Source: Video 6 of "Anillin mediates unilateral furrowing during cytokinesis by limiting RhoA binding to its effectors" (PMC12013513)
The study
The authors use one-cell C. elegans zygotes to ask how anillin (ANI-1) affects RhoA (RHO-1) signalling and the closure of the contractile ring during cell division.

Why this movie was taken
To follow the formin CYK-1, a RhoA effector that polymerizes F-actin, in the division plane during furrow ingression. Formin CYK-1 is tagged with GFP; intensity is shown in a fire-like colour scale (dark blue low, yellow-white high). Left panel: control; right panel: ani-1(RNAi), depleted of anillin. Embryos are uncompressed. Each image is an end-on reconstruction: 21 z-planes 1.5 µm apart, with a 5 µm wide equatorial zone cropped, rotated 90° and maximum-projected. The objective is toward the top, and signal weakens with depth toward the bottom. One time point every 15 s; the printed clock runs from 0 to 255 s after the onset of furrow ingression. A fully black panel has no image at that time. No scale bar is visible.

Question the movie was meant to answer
How is formin distributed in the division plane over time, and does its level or pattern differ with and without anillin?

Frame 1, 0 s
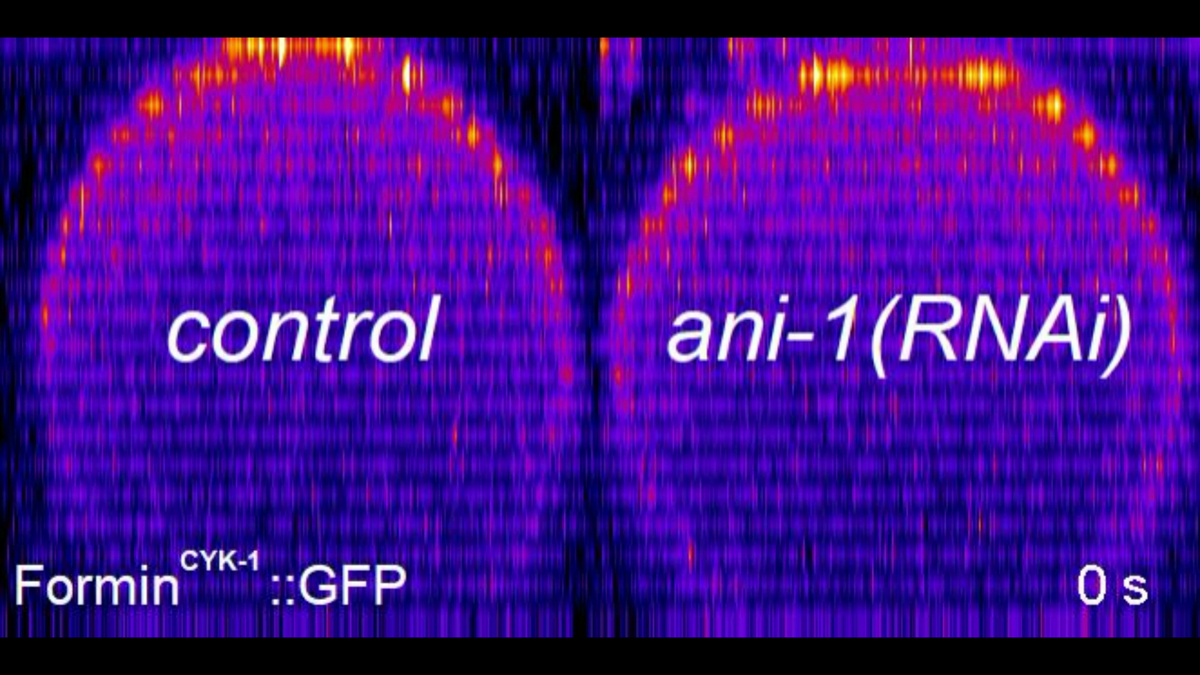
The zygote is about to split in two by tightening a contractile ring around its equator, and we are looking down the division axis, so the ring's whole circumference is in view. In this system the anaphase spindle signals through centralspindlin and ECT-2 to activate RhoA on the equatorial cortex. Active RhoA opens the autoinhibited formin CYK-1, which nucleates and elongates F-actin, and, through Rho-kinase, switches on the myosin that pulls on it. Anillin binds RhoA, actin, myosin and septins, so it could merely scaffold the ring or could also shape RhoA signalling itself. Formin recruitment, with and without anillin, serves here as a readout of that signalling.

At furrow onset both embryos already hold CYK-1 on the equatorial cortex, as a thin, patchy rim around a still wide-open division plane, above a diffuse, probably cytoplasmic pool. Neither rim has visibly ingressed. The anillin-depleted embryo's rim looks about as strong and as patchy as the control's, so initial formin recruitment evidently does not need normal anillin levels. The rim fades away from the objective in both, so depth loss prevents judging whether formin is truly asymmetric around the ring.

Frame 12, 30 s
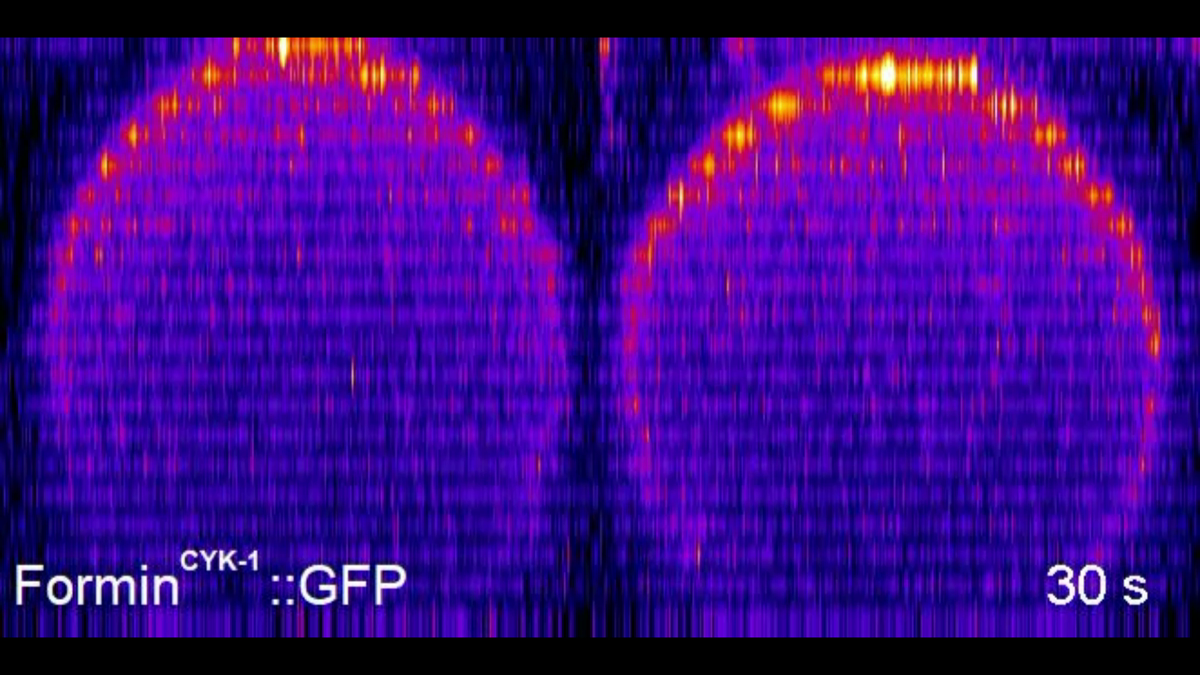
Both rings have begun to tighten, but only slightly: the formin-marked rim has drawn in a little along its flanks, leaving the division plane almost fully open. This slow start fits a period when myosin is still gathering and aligning the actin network that CYK-1 helps build.

The embryos are also starting to differ. In the anillin-depleted zygote, CYK-1 becomes stronger and more continuous along the rim and can be followed farther from the objective, whereas the control's rim stays patchy and gains little. More formin without anillin argues against anillin being a required scaffold for CYK-1. It hints instead that anillin restrains RhoA output, perhaps by competing with effectors for active RhoA or by promoting its inactivation. Tighter packing of existing formin could also brighten the rim, and with one embryo each, slight differences in depth or expression remain possible, so the gap needs to persist.

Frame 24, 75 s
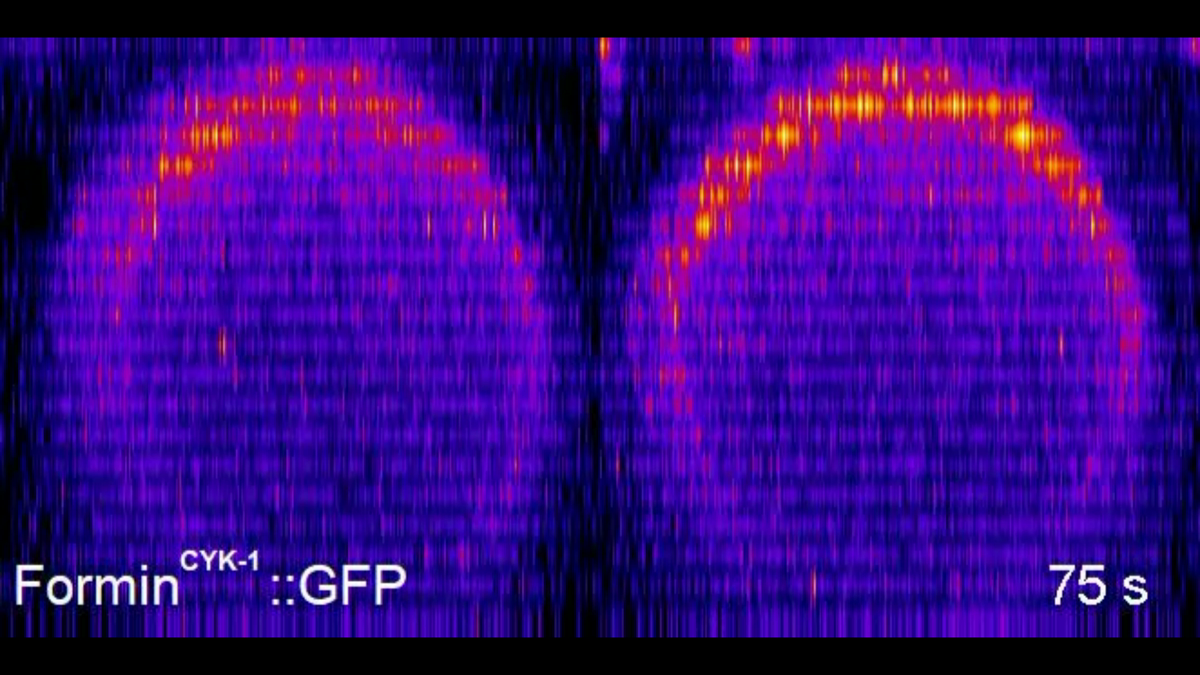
Both zygotes now have a true furrow: the ring has pulled the equatorial membrane inward, so the CYK-1 band sits inside a dimmer halo, probably cytoplasm and cortex of the forming daughters beside the furrow. Ingression becomes clear mainly after 45 s, yet the division plane remains mostly open. The geometries are already parting. In the control, one flank has moved in about twice as far as the other, whereas the anillin-depleted ring has drawn in nearly equally from both flanks. Off-centre closure is normal in these zygotes, and in other work it is lost when anillin or septins are depleted (PMC10709429). The far side is too deep to judge, so this early difference concerns the flanks only.

CYK-1 remains stronger and more continuous in the anillin-depleted ring at each time point, while the control band stays weaker and patchy. The rings have shortened too little and too similarly for circumferential crowding to explain this, though tighter packing along the division axis still could. The persistence favours anillin limiting formin recruitment, yet the extra formin has not obviously sped closure.

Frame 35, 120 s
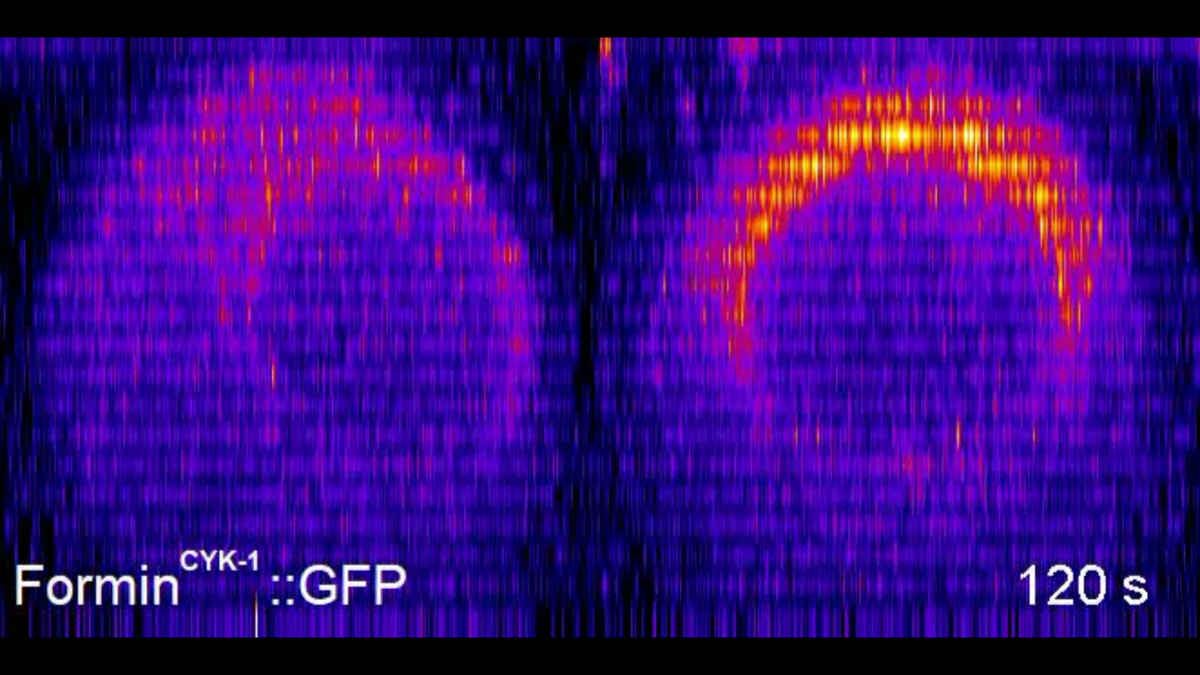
Both rings are now constricting quickly, but with different geometry. In the control, one flank and the objective-facing side sweep inward while the opposite flank stays near the embryo's edge, so the opening becomes strongly off-centre. The anillin-depleted ring draws in from both flanks evenly and stays closer to concentric, with a faint far-side arc appearing by 120 s. This matches other work in which anillin or septin depletion makes closure symmetric (PMC10709429).

CYK-1 also diverges further. It climbs by about a fifth on the objective-facing arc of the anillin-depleted ring, and its excess on the flanks grows by more than half. The control stays about level: its advancing flank, which remains at the same depth, holds its signal, and its objective-facing arc looks dimmer largely because that arc has moved deeper. Both rings have shortened to a similar extent, so circumferential crowding alone should have brightened both; only the ring without anillin gains markedly. Anillin probably limits RhoA-dependent formin recruitment or retention as the ring closes. The control has narrowed at least as far, so more formin does not mean faster constriction here.

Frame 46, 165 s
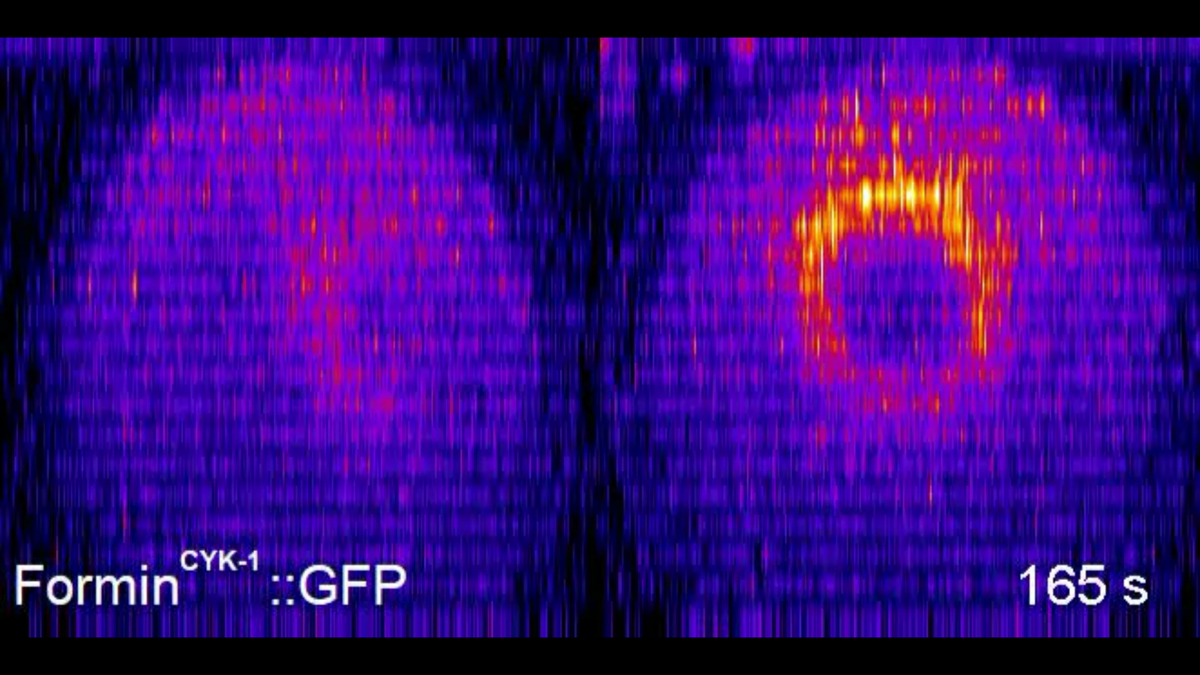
Both zygotes are in the later, fast part of closure. The anillin-depleted ring shrinks to about half its 120 s diameter, with roughly equal steps each 15 s, so each remaining stretch of ring must shorten proportionally faster. It stays nearly concentric, and its far-side arc now completes the circle. The control, still off-centre, runs roughly 15 s ahead; by 165 s only a small, faint pocket of its opening remains, because the lagging flank hardly stands out from its surroundings.

CYK-1 stays concentrated on the anillin-depleted ring, with weaker signal trailing toward the objective-facing surface, probably on the newly ingressed furrow membranes. The control also gains formin locally: the band on its advancing flank brightens by nearly half between 120 and 150 s, before blurring somewhat at 165 s. This concentration on the leading side fits cortex gathering and crowding there as the ring shortens. Even so, it stays below the level of the anillin-depleted flanks. Both rings shortened, so crowding alone cannot explain that lasting gap. It fits anillin limiting RhoA-driven formin recruitment or helping formin leave, though CYK-1 alone cannot separate these. The formin-rich ring is not ahead, so formin abundance does not appear to set closure speed here.

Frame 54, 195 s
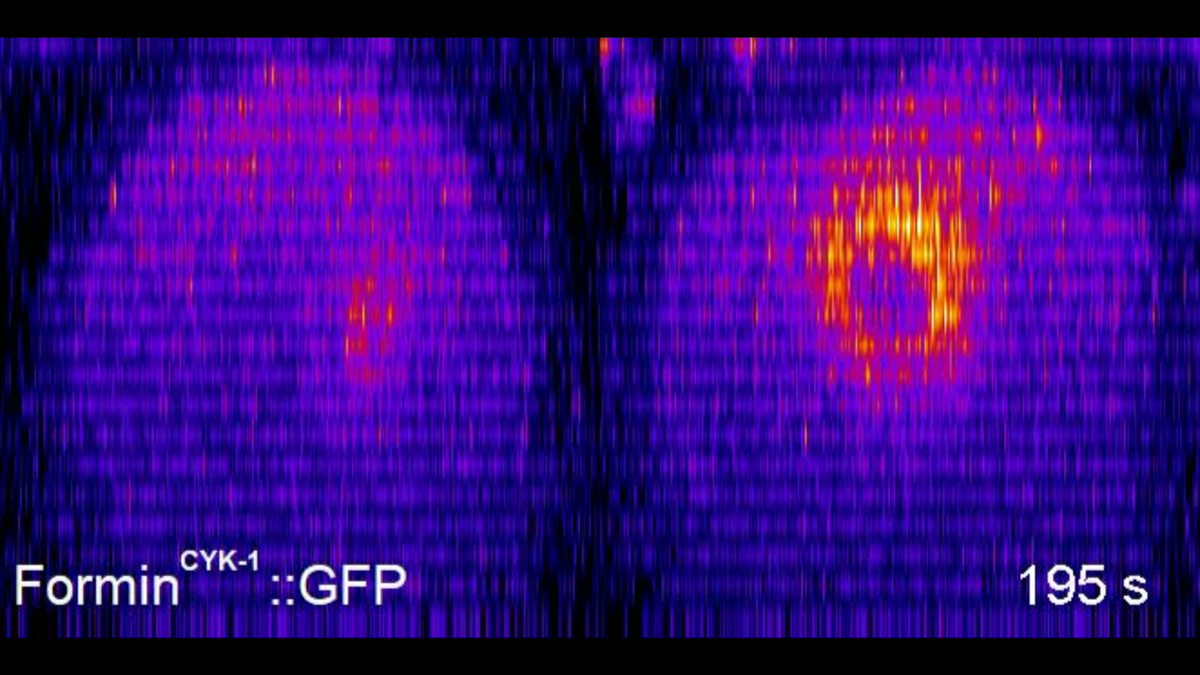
The control zygote is finishing closure, while the anillin-depleted ring is still open and slowing slightly. The control's advancing CYK-1 band kept moving toward the lagging flank; by 180 s it is an elongated patch with no opening that can be made out, and by 195 s it has drawn together into a small, off-centre focus. Its modest brightening probably reflects the remaining formin crowding together as the ring collapses, perhaps where the midbody will form.

Without anillin, the opening shrinks to roughly half its 165 s width in two similar steps and stays near-central. CYK-1 remains abundant: local peaks rise and fall from one image to the next, without a steady decline. The outer edge of the band follows the inner edge inward, only a little more slowly, so the band thickens slightly. Most of the formin therefore travels with the ring rather than being left on the membrane behind it, and the slight thickening could be lingering formin or a tilted ring. The excess formin now accompanies later closure, but this view does not show whether it slows it.

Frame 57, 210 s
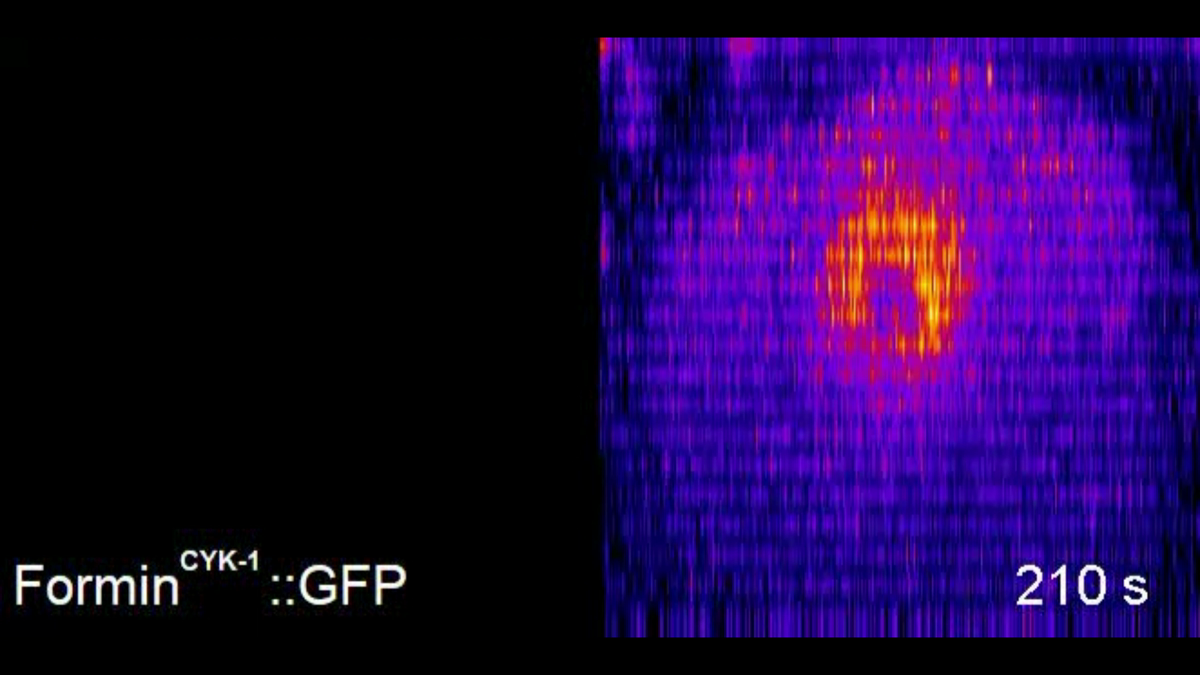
Without anillin, the zygote keeps closing its ring slowly. Over these 15 s the opening narrows by perhaps a third and stays near-central but unsealed, whereas the control had no visible opening by 180 s. The control has no image now, so its late focus cannot be followed, and the blank says nothing about formin loss.

The outer edge of the CYK-1 band continues to draw in with the opening, so the formin behind the ring is still being carried inward, or released, rather than left in place. CYK-1 remains strong. Its signal dips somewhat from the previous image, although a shortening ring should crowd retained formin, but dips of this size have come and gone between earlier images, so this one step does not show formin leaving. The simplest reading is that most formin stays with the ring, at high local density, late into closure.

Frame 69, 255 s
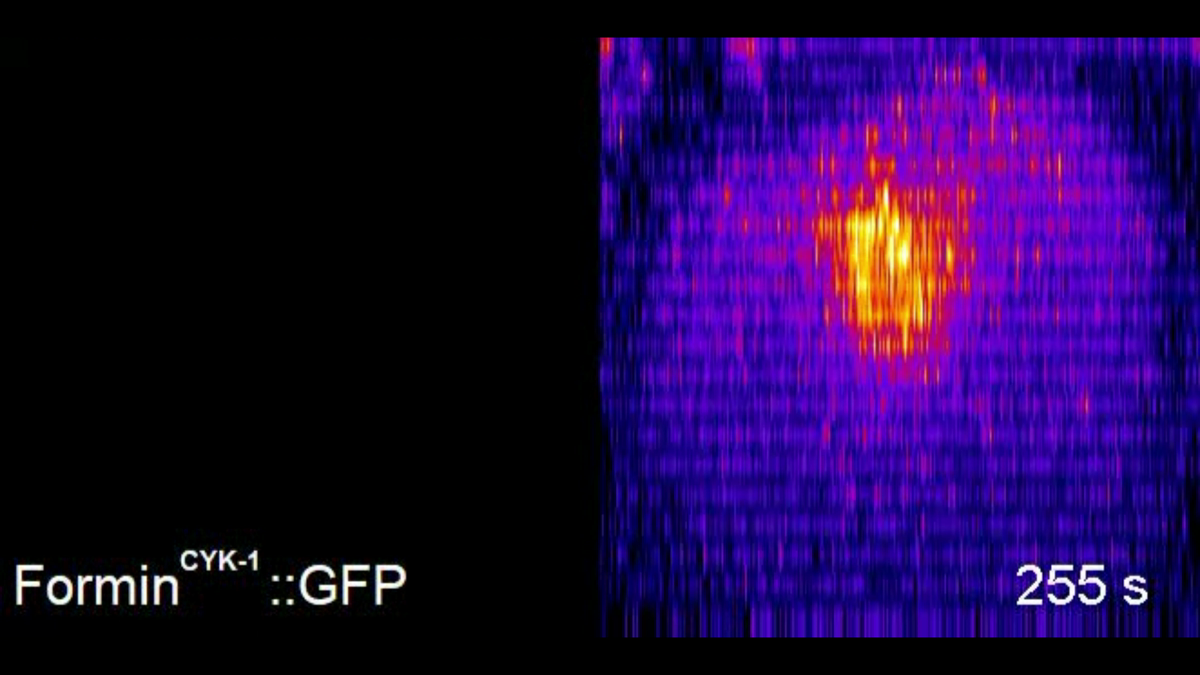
Without anillin, the zygote finally collapses its ring, about a minute after the control lost its visible opening. The gap has shrunk to a small, dim spot by 225 s, is barely discernible at 240 s and is filled with CYK-1 by 255 s, though blur in depth could hide a tiny remaining pore. The focus lies near the embryo's midline rather than toward one flank, in keeping with the more concentric closure.

CYK-1 brightens as the ring shrinks into a compact mass. Its total signal around the ring changes much less than its peak brightness, staying roughly level through 240 s with a modest rise at 255 s. Crowding of retained formin therefore explains much of the late brightening, with continued RhoA-driven recruitment possible at the end; bleaching is clearly not dominating. Crowding alone does not explain the excess that appeared early, while the ring was wide. Together, the movie supports anillin limiting formin accumulation from early ingression onward. The late finish in this embryo shows that abundant formin does not ensure fast closure. Whether the excess hinders closure, or anillin loss slows it in another way, cannot be told from one embryo per condition.

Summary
The zygote divides by tightening an equatorial ring. Active RhoA opens the formin CYK-1, which builds F-actin, and activates myosin, which pulls on it. At 0 s both zygotes carry similar, patchy CYK-1 on the equatorial cortex. By 30 s, and clearly at 75 s, the anillin-depleted ring holds more formin in a more continuous band, although both rings are still wide. By 120 s the control ring is closing off-centre with its CYK-1 about level once depth is considered; the depleted ring closes more concentrically while its formin climbs. The control's formin then concentrates on its advancing flank by 150 s, loses its visible opening by 180 s and ends as a small off-centre focus at 195 s. The depleted ring is still open then. Its gap is barely discernible at 240 s and filled with CYK-1 by 255 s. Anillin is therefore not needed to recruit this formin. It probably limits RhoA-dependent accumulation, and it helps make closure off-centre.

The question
In the control, CYK-1 forms a patchy rim (0 s), then a weak band (75 s) that roughly keeps its level at a given depth, brightens locally on the advancing flank (150 s) and ends as a modest focus (195 s). Without anillin it starts at a similar level, then becomes stronger and more continuous (75 s), persists as a bright ring (165 and 195 s) and ends in a dense mass (255 s). So both level and pattern differ. The movie answers clearly for these two embryos, but only partly in general: there is one embryo per condition, signal falls with depth and the far side is poorly seen, and the control has no late images. It does not measure RhoA activity or show whether formin arrives faster or leaves more slowly.

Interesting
1. The control ring closes off-centre, whereas the anillin-depleted ring stays nearly concentric (75–195 s). In other work anillin knockdown makes closure symmetric, formin knockdown does not, and a mutation in the RhoA activator NOP-1 restores the asymmetry (PMC10709429). Excess RhoA signalling around the whole ring could therefore erase the lead of one side. Measuring ring-centre displacement and CYK-1 together, in depleted embryos with and without NOP-1, would test it.

2. The depleted ring here finishes about a minute late despite abundant formin, but this may not be general. In the paper's matching myosin movie the control and depleted rings close at about the same time, whereas in its RhoA-probe movie the depleted ring lags by more than a minute. Excess actin could resist late closure, or embryos and strains may simply vary. Closure times from many embryos, with CYK-1 partly reduced, would separate these.

3. The excess formin builds up early, while the ring is wide, but the late brightening without anillin comes with only a modest change in total signal. Recruitment probably dominates early and crowding of retained formin late. Photobleaching recovery at both stages, alongside an active-RhoA sensor, could separate faster arrival from slower release.

